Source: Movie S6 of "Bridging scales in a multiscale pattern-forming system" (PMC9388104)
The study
The authors combine simulations with cell-free experiments on the E. coli proteins MinD and MinE, which cycle between solution and membrane using ATP. They ask how the height of the liquid above a membrane affects protein organisation.

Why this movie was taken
It shows a wedge-shaped flow chamber with a steep height gradient; a companion movie uses a shallow one. There are no cells. Both glass surfaces, bottom and top, carry a lipid bilayer. About 1 µM MinD and 1 µM MinE were injected with ATP; a fraction is dye-labelled (MinD-Cy3, MinE-Cy5). The grey signal is fluorescence; which protein is shown is not stated. The long strip consists of adjacent fields along the wedge; which end is taller is not stated. Spinning-disk microscope, 20× objective. Clock 00:00 to 01:06 over 67 frames, read as hours:minutes (1 min per frame) because imaging was every 30 or 60 s. Scale bar 500 µm.

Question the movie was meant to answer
How is Min protein fluorescence arranged along a steep wedge, and how does it change over time and with position?

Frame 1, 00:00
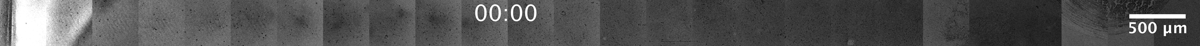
The system is a stripped-down version of the machinery that positions division in E. coli: MinD, MinE, ATP and two facing lipid bilayers. From other work, ATP-bound MinD dimers settle on the membrane, then recruit more MinD and also MinE. MinE triggers ATP hydrolysis, which releases MinD into solution, where it must swap ADP for ATP before rebinding. Cooperative attachment, delayed reactivation and fast diffusion in the liquid together let an even protein layer break up into waves or oscillations. The wedge tests how liquid height shapes this, since height sets how much protein each patch of membrane can draw on and how readily the two membranes exchange it.

At the start, the Min proteins show no resolved wave train. Over most of the wedge the signal is weak and diffuse, so protein is either still dissolved or bound without clear large-scale order; finer patterns could be missed at this scale. The exception is an intense, saturated band near one end, bordered by narrow stripes parallel to its edge. It could be accumulated Min protein, but the chamber boundary or a deeper fluorescent layer could also explain it, and only movement would favour the first. Brightness steps between adjoining fields come from tiling, not protein boundaries.

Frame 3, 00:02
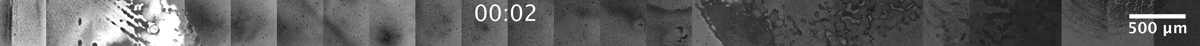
Within two minutes the Min proteins leave their diffuse starting state and organise differently along the wedge. Toward the end opposite the original bright band, speckled domains appear by 00:01 and form a clearer mesh of islands and winding borders by 00:02, behind an oblique edge. This fits self-reinforcing MinD recruitment amplifying small differences while MinE strips MinD off elsewhere.

Nearer the bright end, an intense patch with ragged, sharp borders forms, while membrane just inward of it goes from bright to dark within a minute. Attachment and release therefore probably swing over large areas together. The middle shows only broad, shifting shading, perhaps a more synchronous state, though settling flow after injection could contribute. With one image per minute, possibly near the cycle time, wave direction is uncertain.

The original band has faded, so much of it was probably protein rather than a fixed chamber edge. The unchanged texture at the opposite extreme probably is chamber structure.

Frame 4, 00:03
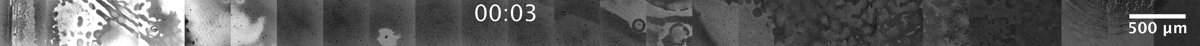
The Min proteins reload onto membrane that was depleted a minute ago. Just inward of the intense patch, a dim stretch several hundred micrometres long becomes almost evenly bright, with only a darker margin on one side. This same area went from bright to dark before, so the reversal supports the idea of large-area swings between MinD binding and MinE-driven release. Diffusion could not carry protein that far in a minute, so MinD probably reactivates and binds from the liquid directly overhead, nearly in phase across the area; a fast phase wave or residual flow is also possible. Small dark specks hold their positions through the change, suggesting fixed membrane defects.

The older patch now breaks into rounded dark holes and oblique stripes, so uniform and patterned states lie side by side. In the formerly diffuse middle, one sharp-edged bright island appears where a soft dark spot lay a minute ago, perhaps where local recruitment outruns its surroundings. Farther along, islands and a ring-like domain occupy the same places as the dark spots and oblique borders of 00:01, so these sites recur rather than arising now. The mesh beyond persists but is rearranged.

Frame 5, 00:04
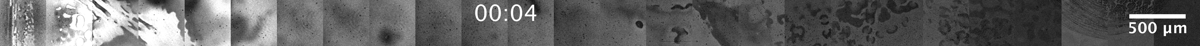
The Min proteins swap sides across a border that barely moves. Beside the old intense patch, MinD-MinE-poor membrane loads while its loaded neighbour empties, yet their ragged boundary keeps nearly the same course. A slowly advancing front would have shifted it, so the two areas are probably oscillating in opposite phase, each exchanging protein with the liquid above it. Weak lateral coupling could let so sharp a phase jump persist; exchange with the opposite membrane may also contribute, but one fluorescence view cannot show it. The border appears twice at the seam because the fields overlap, so this is not a second front.

The stretch that had just reloaded partly dims again. In the middle, a small bright domain becomes a dark one in the same place, so I would now read such islands as out-of-phase patches rather than sites where recruitment simply outran its surroundings. Reversal within one frame suggests cycles of only a few minutes or less, too coarsely sampled for a period. Farther along, the mesh resolves into dark-rimmed islands.

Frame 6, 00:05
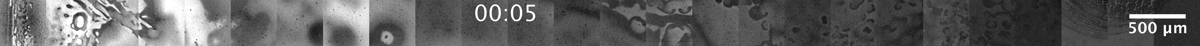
The Min proteins swap sides again near the same border, which strengthens the antiphase reading. The loaded patch releases much of its protein and turns grey, while its depleted neighbour fills with MinD-MinE. Thin fingers that were protein-poor inside the patch are now protein-rich, so small domains also keep their phase offset from their surroundings. The old ragged border has given way to a smooth gradient, and a new crisp edge stands at the outer side of the freshly loaded membrane. In a companion movie with two labels and images every 30 s, membrane loads gradually and releases abruptly, so soft sides here probably mark loading and crisp edges release.

In the middle, a dark spot becomes a dark ring around a crisp bright core. If crisp edges mark release, the core is the last part still to empty, while membrane outside the ring is already reloading. One frame cannot show which way the ring moves. Farther along, winding bright bands and islands within the oblique dark patch closely match those of 00:03, so they reflect the same recurring sites rather than new spread toward the middle.

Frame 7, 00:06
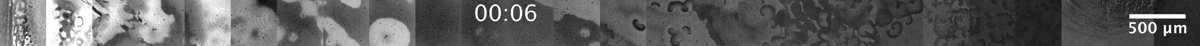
The Min proteins swap sides once more beside the old intense patch, now including fine detail. Loaded membrane empties within the minute, and two depleted lobes next to it fill, while the protein-rich neck between them becomes relatively dim. Specks on the membrane stay put, so MinD and MinE are probably exchanging with the liquid overhead rather than being carried sideways by flow. The refilled lobe ends in a ragged step, probably where release has reached, and a broad gradient lies beyond it where membrane reloads. The phase jump is therefore bounded by two differently shaped edges rather than by one fixed line.

In the middle, the dark ring with a bright core becomes a bright disc, roughly 350 µm across, with a crisp rim and a small, softly darker centre. If loading is gradual and release abrupt, the centre is the last part to fill and the crisp rim is where release has arrived from outside. This points to a phase wave of staggered local cycles converging on the centre rather than protein spreading outward. Farther along, the winding bands give way to dark hooks and arcs, possibly broken wave fronts, while the mesh beyond persists in rearranged form.

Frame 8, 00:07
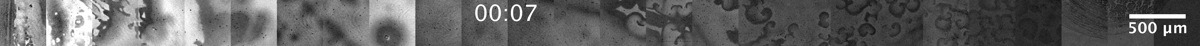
The Min proteins swap sides again around the long-standing phase border. Loaded membrane releases most of its protein within the minute while its depleted neighbour fills, and small domains invert too: a protein-rich lobe at the chamber edge becomes protein-poor. The crisp edge now lies about 200 µm farther from the bright end than it did a minute ago, close to where it stood at 00:05, while a soft gradient lies where the earlier step was. The border thus has two alternating positions, one for each half of the swing. Fixed membrane specks again argue against sideways flow.

In the middle, the bright disc empties to leave a soft, rounded dark area, while membrane around it is now bright. This fits a site that lags its surroundings: it empties after them and reloads after them.

Farther along, dark hooks and curls become prominent in what was mostly a diffuse dark patch, beside bright islands. They may be broken wave fronts curling into spirals, though rotation is not yet shown. The mesh beyond stays finely patterned, so large-area switching and finer waves still coexist along the wedge.

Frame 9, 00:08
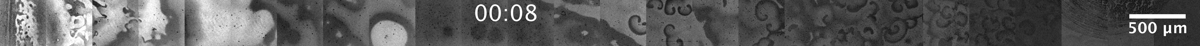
The Min proteins swap sides again at the long-standing phase border. Membrane beside the old patch releases MinD-MinE while its depleted neighbour loads. The crisp edge is back about 200 µm nearer the bright end, and the place where it stood at 00:07 is now a soft gradient, as expected if crisp edges mark release and soft ones loading. Fixed specks again rule out bulk sliding. This near-frame-by-frame alternation suggests a period near two minutes, though faster cycles sampled once a minute could look the same.

In the middle, the emptied rounded area refills as a nearly even, sharp-edged disc about 300 µm wide, while its bright surroundings release protein. This again fits a local oscillator that lags its surroundings, although its earlier rings suggest staggered timing inside.

Farther along, a broad sharp-edged protein-rich domain loads, and beyond it hooks and curls are distinct across several fields, generally finer toward the far end. They are probably broken wave fronts forming spirals, but one-minute sampling does not establish rotation.

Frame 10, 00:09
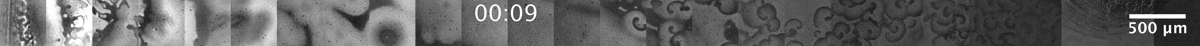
The Min proteins still exchange between membrane and liquid over large areas, but this time the swap is incomplete and graded. Next to the long-standing phase border, evenly loaded membrane loses only part of its MinD-MinE, leaving a soft, curved dark band, while the depleted corner beside it fills. Fixed specks again rule out sliding. Release is probably staggered across what looked like a uniform patch, although a period that is not exactly two minutes would also catch the cycle midway. The curved band appears twice because adjoining fields overlap.

In the middle, the surroundings reload, leaving a few dark remnants, and the even disc becomes a dim ring around a brighter core. This tempers my reading of simple inversion in place: phase also varies from centre to rim, so a target wave remains possible.

Farther along, the broad protein-rich domain fades and distinct curls now occupy its far part. Spiral-like patterning may therefore be spreading toward the middle, though rotation is still unproven.

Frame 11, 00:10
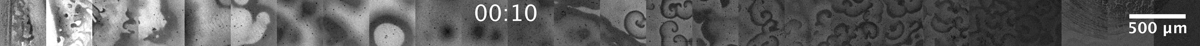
The Min proteins continue their side-swapping at the long-standing phase border. The membrane that was dim a minute ago loads MinD-MinE into a bright, angular lobe, while the brightest membrane just beyond it releases protein and becomes a dark crescent. Specks hold position, so protein was not swept along. The crisp edge now lies roughly 200 µm nearer the bright end than at 00:09, but almost exactly where it stood at 00:08. The border therefore keeps alternating between two positions, each tied to one half of the cycle. The sites stay put over several swings, so local timing differences persist in the membrane and the liquid above it.

In the middle, the bright core grows into a full disc within a dark ring, much as at 00:06. This recurrence shows that the site holds its timing. Its crisp rim facing depleted surroundings suggests that they release first and that the disc lags. Small dark spots also appear in the even membrane nearby, perhaps new out-of-phase centres.

Farther along, large curls stand out at the inner edge of the finely patterned zone, with tighter ones beyond; their rotation remains unproven.

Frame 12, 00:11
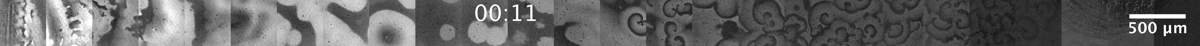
The Min proteins now switch places across a wide stretch of the middle, turning soft gradients into two nearly uniform states. A blurred, oval, MinD-MinE-poor patch loads evenly, while the protein-rich bands flanking it release protein and become dark domains with crisp, rounded edges. Membrane specks stay put, so this is exchange with the liquid rather than flow. MinE-driven release is probably the switch-like step, so small phase differences become abrupt borders when the membrane is caught emptying; the graded view a minute earlier probably caught the slower loading phase.

The small dark spots seen in the even membrane become bright discs against depleted surroundings, supporting their reading as out-of-phase centres that load and release late. The neighbouring full disc gains a darker centre, repeating the 00:06 sequence; a soft dark centre inside a crisp rim suggests that the centre loads last.

Near the old intense patch, the bright angular lobe dims again. Farther along, the curls rearrange into wider arcs; their rotation is still unresolved.

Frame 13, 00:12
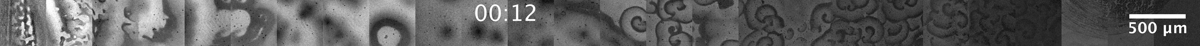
The Min proteins are now caught in several stages of their cycle side by side next to the old phase border. The broad domain that was evenly loaded at 00:11 releases much of its MinD-MinE, becoming grey in places and a dark crescent in others. The dim membrane on one flank loads into a bright, ragged patch, and the depleted band on the other flank refills. Specks stay put, so protein again exchanged with the liquid. The abrupt step at the field seam is not a protein border: the same specks appear on both sides, so one membrane area is shown twice, perhaps at slightly different moments.

In the middle, the bright discs become soft dark spots as their surroundings reload, supporting persistent out-of-phase centres. The larger disc now has a crisp bright core inside a dark ring, with soft reloading outside, so its rim has emptied before its centre. This again favours a site that lags its surroundings, with the phase wave running inward.

Farther along, one large curl persists near its previous place beside new oblique bands. It is probably a spiral with a fairly stable core, though its rotation is unresolved.

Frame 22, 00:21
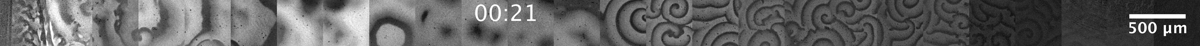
The Min proteins settle into two coexisting regimes. Along the finely patterned stretch, spirals wind up and fill the remaining diffuse membrane. The large curl keeps its core but gains outer arcs toward the middle, and patchy ground beside it becomes banded. On each arc the crisp rim faces the core and the gradual slope faces outward. In a companion movie sampled every 30 s, outward-travelling Min waves have just this shape, so MinE-driven release probably follows MinD recruitment outward here too.

In the middle, MinD-MinE still switches over large areas. At 00:15, soft depleted spots become sharp protein-rich islands in emptied membrane, then the area reloads by 00:16. Images two minutes apart look alike: sharp protein-poor bands only gradually widen from 00:16 to 00:20, before soft spots return at 00:21. This supports a cycle close to two minutes, or a simple fraction of it, so the slow widening is probably drifting phase rather than a slow front. The out-of-phase disc persists.

Near the old bright patch, the ragged phase border curls into a hook, perhaps another spiral. Liquid height probably shifts the balance between the regimes.

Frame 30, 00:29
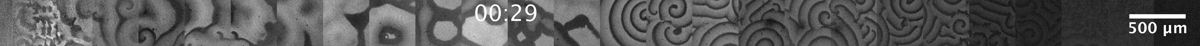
The Min proteins keep their two regimes, but large-area switching in the middle now looks hemmed in by wave patterns on both sides. There, angular MinD-MinE-rich islands shrink between 00:24, 00:26 and 00:28, yet at 00:25 the membrane is nearly evenly loaded, with soft depleted spots at the same sites. The islands are therefore not eroding slowly; each cycle is probably caught slightly later, so the period is slightly under two minutes. Two-minute steps run gradual loading and abrupt release in the right order, which supports this. The island sites empty last and load last, and release fronts close in on them.

Farther along, spirals hold their cores while short, broken waves become clearer concentric arcs, suggesting stronger centres are entraining their neighbours. The arcs seem to creep toward the cores, repeating about every four frames, but their crisp rims face inward as in outward waves. A period near 1.3 minutes sampled once a minute would create that illusion. With crests about 95 µm apart, this means roughly 1.2 µm/s outward.

Toward the old bright patch, the single hook is joined by several curls. Membrane there dims by about a quarter while the spiral zone does not, so protein is probably being lost or redistributed locally.

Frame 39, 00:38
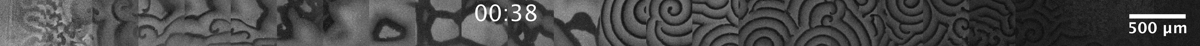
The Min proteins in parts of the middle return almost to their 00:29 state: similar MinD-MinE-rich polygons, with the same straight, depleted borders, reappear at 00:38. Images two minutes apart drift smoothly between: soft depleted spots fade from 00:30 to 00:34, borders darken, then polygons shrink through 00:38. At 00:35, small loaded cores sit inside depleted rings. Nearer the bright end the membrane is instead in the opposite state after nine minutes, so the local period is not uniform.

Where the recurrence holds, nine minutes probably spans five cycles of about 1.8 minutes rather than four of about 2.25. The shorter period keeps the two-minute sequence in its true order, with gradual loading and abrupt release; the longer one would reverse it. The apparent shrinkage is then real within each cycle: polygon borders release first, fronts move inward, and each core releases last. These phase waves converge on their centres, unlike the outward spirals.

Beyond the middle, large spirals hold their cores and tighten into cleaner, more complete arcs. Toward the old bright patch, curls persist among broken bands, so that zone remains less orderly, and its membrane signal keeps falling while the spiral zone changes little.

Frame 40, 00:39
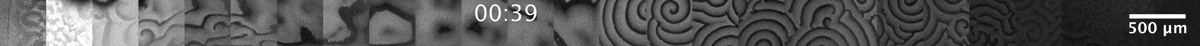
The Min proteins in the middle swap states as in earlier cycles: the MinD-MinE-rich polygons of 00:38 mostly empty to soft depleted spots, while their dark borders reload. One domain keeps a bright angular rim around a greyer interior, so its centre and edge remain out of phase. Farther along, spirals keep their cores while their arcs change position.

Toward the old bright patch, three neighbouring fields brighten abruptly, the nearest to saturation and the others progressively less, but each change stops at straight seams. Membrane recruitment would not respect those edges, so this is probably extra light from something in the liquid or an imaging fault. Thin, winding protein-poor borders remain visible through the glare, so the curls and broken bands persist; the rounded dark area cannot be confidently read as depleted membrane. This also weakens my claim that the fading of the saturated band after 00:00 showed protein leaving.

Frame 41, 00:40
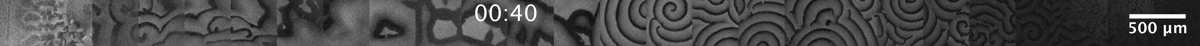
The Min proteins near the old bright patch keep their wave pattern after the glare disappears within a minute. Protein-poor bands and a small hook remain in the neighbouring field, but they lie in new places with a different shape, as expected of waves that load and release MinD-MinE locally. The rounded dark area vanishes with the glare, leaving fairly even membrane. Both were therefore probably caused by something passing through the liquid or a brief imaging fault, not by membrane depletion. The adjoining field is still a jumble of small patches, so that zone remains disorderly.

In the middle, angular MinD-MinE-rich islands return, surrounded by wide depleted borders, after the soft spots of 00:39. This continues the alternation at nearly every frame, again without fixing the true period. The domain with the bright rim now has a small dark core inside a bright halo, so its centre and edge still cycle out of phase.

Farther along, spirals keep their cores while their arcs shift, with no clear change of regime.

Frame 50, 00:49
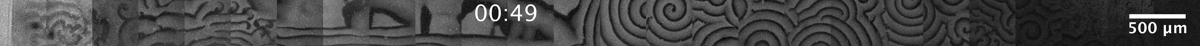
The Min proteins begin replacing large-area switching in the middle with a travelling-wave pattern entering along one long side of the chamber. A thin MinD-MinE-poor band parallel to that side is present by 00:41. It continues bands already stacked along the same side toward the old bright patch, and it lengthens toward the spirals by more than a millimetre by 00:47. Two or more bands are stacked there by 00:48 and reach farther through the middle by 00:49, cutting into the polygonal domains. Because they remain through both halves of the alternation, they are probably a wave train that cycles faster than the membrane it invades. Its source could be the side wall or the curls nearer the bright end.

The islands still appear to shrink at two-minute steps to 00:46, with soft depleted spots at 00:43. At 00:49 the polygons are large again with narrow borders, an apparently earlier stage than 00:40, so the recurrence time differs from nine minutes. Wave direction remains unresolved for the new bands.

The glare and rounded dark area at 00:48 vanish by 00:49, again pointing to an optical cause. Farther along, spirals hold their cores; near the old bright patch, concentric arcs emerge from disorder.

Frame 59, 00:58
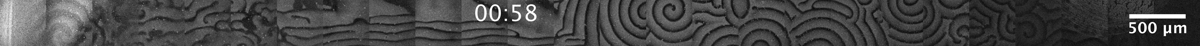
The Min proteins in the middle now mostly run as travelling waves, and large-area switching is squeezed into a shrinking margin. MinD-MinE-poor bands parallel to one long side grow from about two at 00:50 to three or four by 00:58, stacking across most of the chamber's width. The old alternation survives only on the opposite side: dark domains return in alternate minutes from 00:51 to 00:57, smaller each time, with soft remnants between. The crisp rim of each band faces the long side it lines, so the waves probably travel from that side into the chamber. They repeat about every 1.3 minutes, assuming the apparent drift back toward the side is a sampling illusion. In oscillating media generally, the faster wave source takes over slower territory, and the switching here was slower, near two minutes.

Where the bands reach the spiral zone, they join its outer arcs at sharp kinks. Such kinks probably mark where two wave trains meet with nearly matched rhythms. The spirals keep their cores and overall layout.

Near the old bright patch, tangled arcs sharpen into a clean concentric set, suggesting one centre is organising that membrane, while its neighbour stays ragged. The glares at the far end at 00:50 and at the bright end at 00:57 stop at seams and vanish, so they are optical.

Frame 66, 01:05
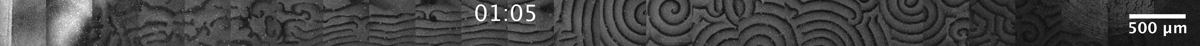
The Min proteins largely keep the wave-dominated state they had reached. Most spirals hold their cores, but their arcs shift clearly from minute to minute, so MinD binding and MinE-driven release continue. The arcs seem to creep inward and repeat about every five frames next to the middle and about every nine toward the far end. Because their crisp rims face the cores, they probably run outward with true periods near 1.25 minutes, shortening to about 1.1 minutes toward the far end. Position along the wedge would then set the pace as well as the pattern.

In the middle, bands still span much of the width. Large-area switching survives only as dark patches along one margin, clearest at 00:59 and small by 01:05, so the waves have nearly taken over. Toward the old bright patch, bands are broken into hooks with free ends, more numerous by 01:04. Free ends can seed spirals in oscillating media, but none has matured here.

The concentric arcs by the old bright patch blur into a diffuse glow after 01:00, while the adjoining field dims over several minutes. Out-of-focus light probably hides the waves, though real loss of order is possible, so I cannot say that this centre still organises the membrane.

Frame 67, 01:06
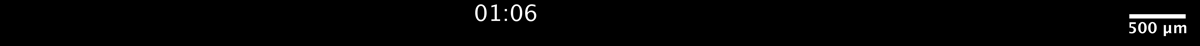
The Min proteins cannot be followed at 01:06, because the image is blank along the whole wedge, so this says nothing about whether the waves stopped. If ATP had run out, MinD would be expected to leave the membrane, but labelled protein in the liquid should still give a diffuse background and the fixed membrane specks should remain. All of these vanish at once, so the final frame was probably empty or not recorded.

The last usable evidence is therefore 01:05, when MinD-MinE still formed spirals with long-lived cores, stacked bands through the middle and broken hooks toward the old bright patch. Over the hour, waves largely replaced large-area switching in the middle, while position along the wedge continued to separate the pattern types. Liquid height probably contributes to that order. In chambers of fixed height, Min proteins form incoherent standing patches at 2–6 µm, large-area oscillations near 15 µm and travelling waves at 57 µm (PMC8175580). The order from ragged patches through switching to spirals would fit liquid that deepens away from the bright end, but without a stated taller end this is a guess.

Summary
ATP-bound MinD binds the membrane and recruits more MinD together with MinE. MinE triggers ATP hydrolysis and release, and MinD must reactivate in the liquid before it can rebind. At 00:00 the proteins show no clear order. By 00:02 a fine mesh forms toward one end, while membrane toward the bright end begins to load and empty over hundreds of micrometres. From 00:03 to 00:12 neighbouring areas alternate out of phase while membrane specks stay fixed, so proteins probably exchange with the liquid rather than being swept along. Curls appear in the finer zone by 00:07 to 00:11 and grow into spirals with long-lived cores by 00:39. Meanwhile membrane signal toward the bright end falls by nearly half between 00:20 and 00:38, but the spiral zone barely changes. The middle keeps switching in polygonal domains until stacked bands enter along one long side from about 00:41. By 00:58 the bands span most of its width, and by 01:05 large-area switching survives only at a margin. The blank 01:06 frame shows nothing about the proteins.

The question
The movie answers this partly. It clearly shows that Min organisation depends on position and time. At 00:11 and 00:39, large switching domains occupy the middle, spirals and finer waves lie beyond, and less orderly bands lie toward the bright end. Frames 00:41 to 00:58 show bands replacing much of the switching, so the zones are not fixed. In chambers of fixed height, standing-wave chaos, large-area oscillation and travelling waves follow one another as height rises, and several can coexist at intermediate heights (PMC8175580). That would fit liquid deepening away from the bright end, but the taller end is not stated, and edges, injection or uneven loading could contribute. The effect of steepness is also uncertain. The legends assign mostly travelling waves to the steep wedge and more large-area oscillation to the shallow one, yet this movie shows much more large-area switching than the file numbered as the shallow wedge. The two files may be exchanged.

One-minute sampling distorts the motion, but wave shape helps: in a companion movie imaged every 30 s, membrane loads gradually and releases abruptly. By that rule, spirals probably run outward with periods of 1.1 to 1.4 minutes, although they seem to creep inward, and the middle switches in slightly under two minutes. Faster imaging must confirm this. An unnamed protein on an unspecified membrane cannot show how the two membranes interact.

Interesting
First, bands parallel to one long side invade the middle after 00:41. They probably run inward from that side and cycle faster than the membrane they replace, so they would entrain it. They also extend bands that already lined the same side nearer the bright end, so the wall need not be their source. I am confident of the replacement, less of the cause. Imaging every few seconds would give local periods and direction; changing the side-wall coating would test the edge.

Second, spirals keep their cores for tens of minutes. They may be self-sustaining, or pinned to membrane defects. Persistence is clear and outward rotation likely; pinning is not shown. Fast imaging, a lipid-dye map and deliberately placed defects would separate these.

Third, a centre in the middle shows repeated disc and ring states (00:06, 00:11), and nearby islands recur at the same sites. Edge shapes suggest that these sites load and empty last, so phase waves close in on them, opposite to the spirals. Local differences in membrane, or exchange with the facing membrane, may set their phase; at intermediate heights the two membranes can oscillate in antiphase (PMC8175580). Recurrence is fairly certain; the mechanism is a guess. Imaging both membranes and both proteins together, then repeating with one membrane passivated, would test it.

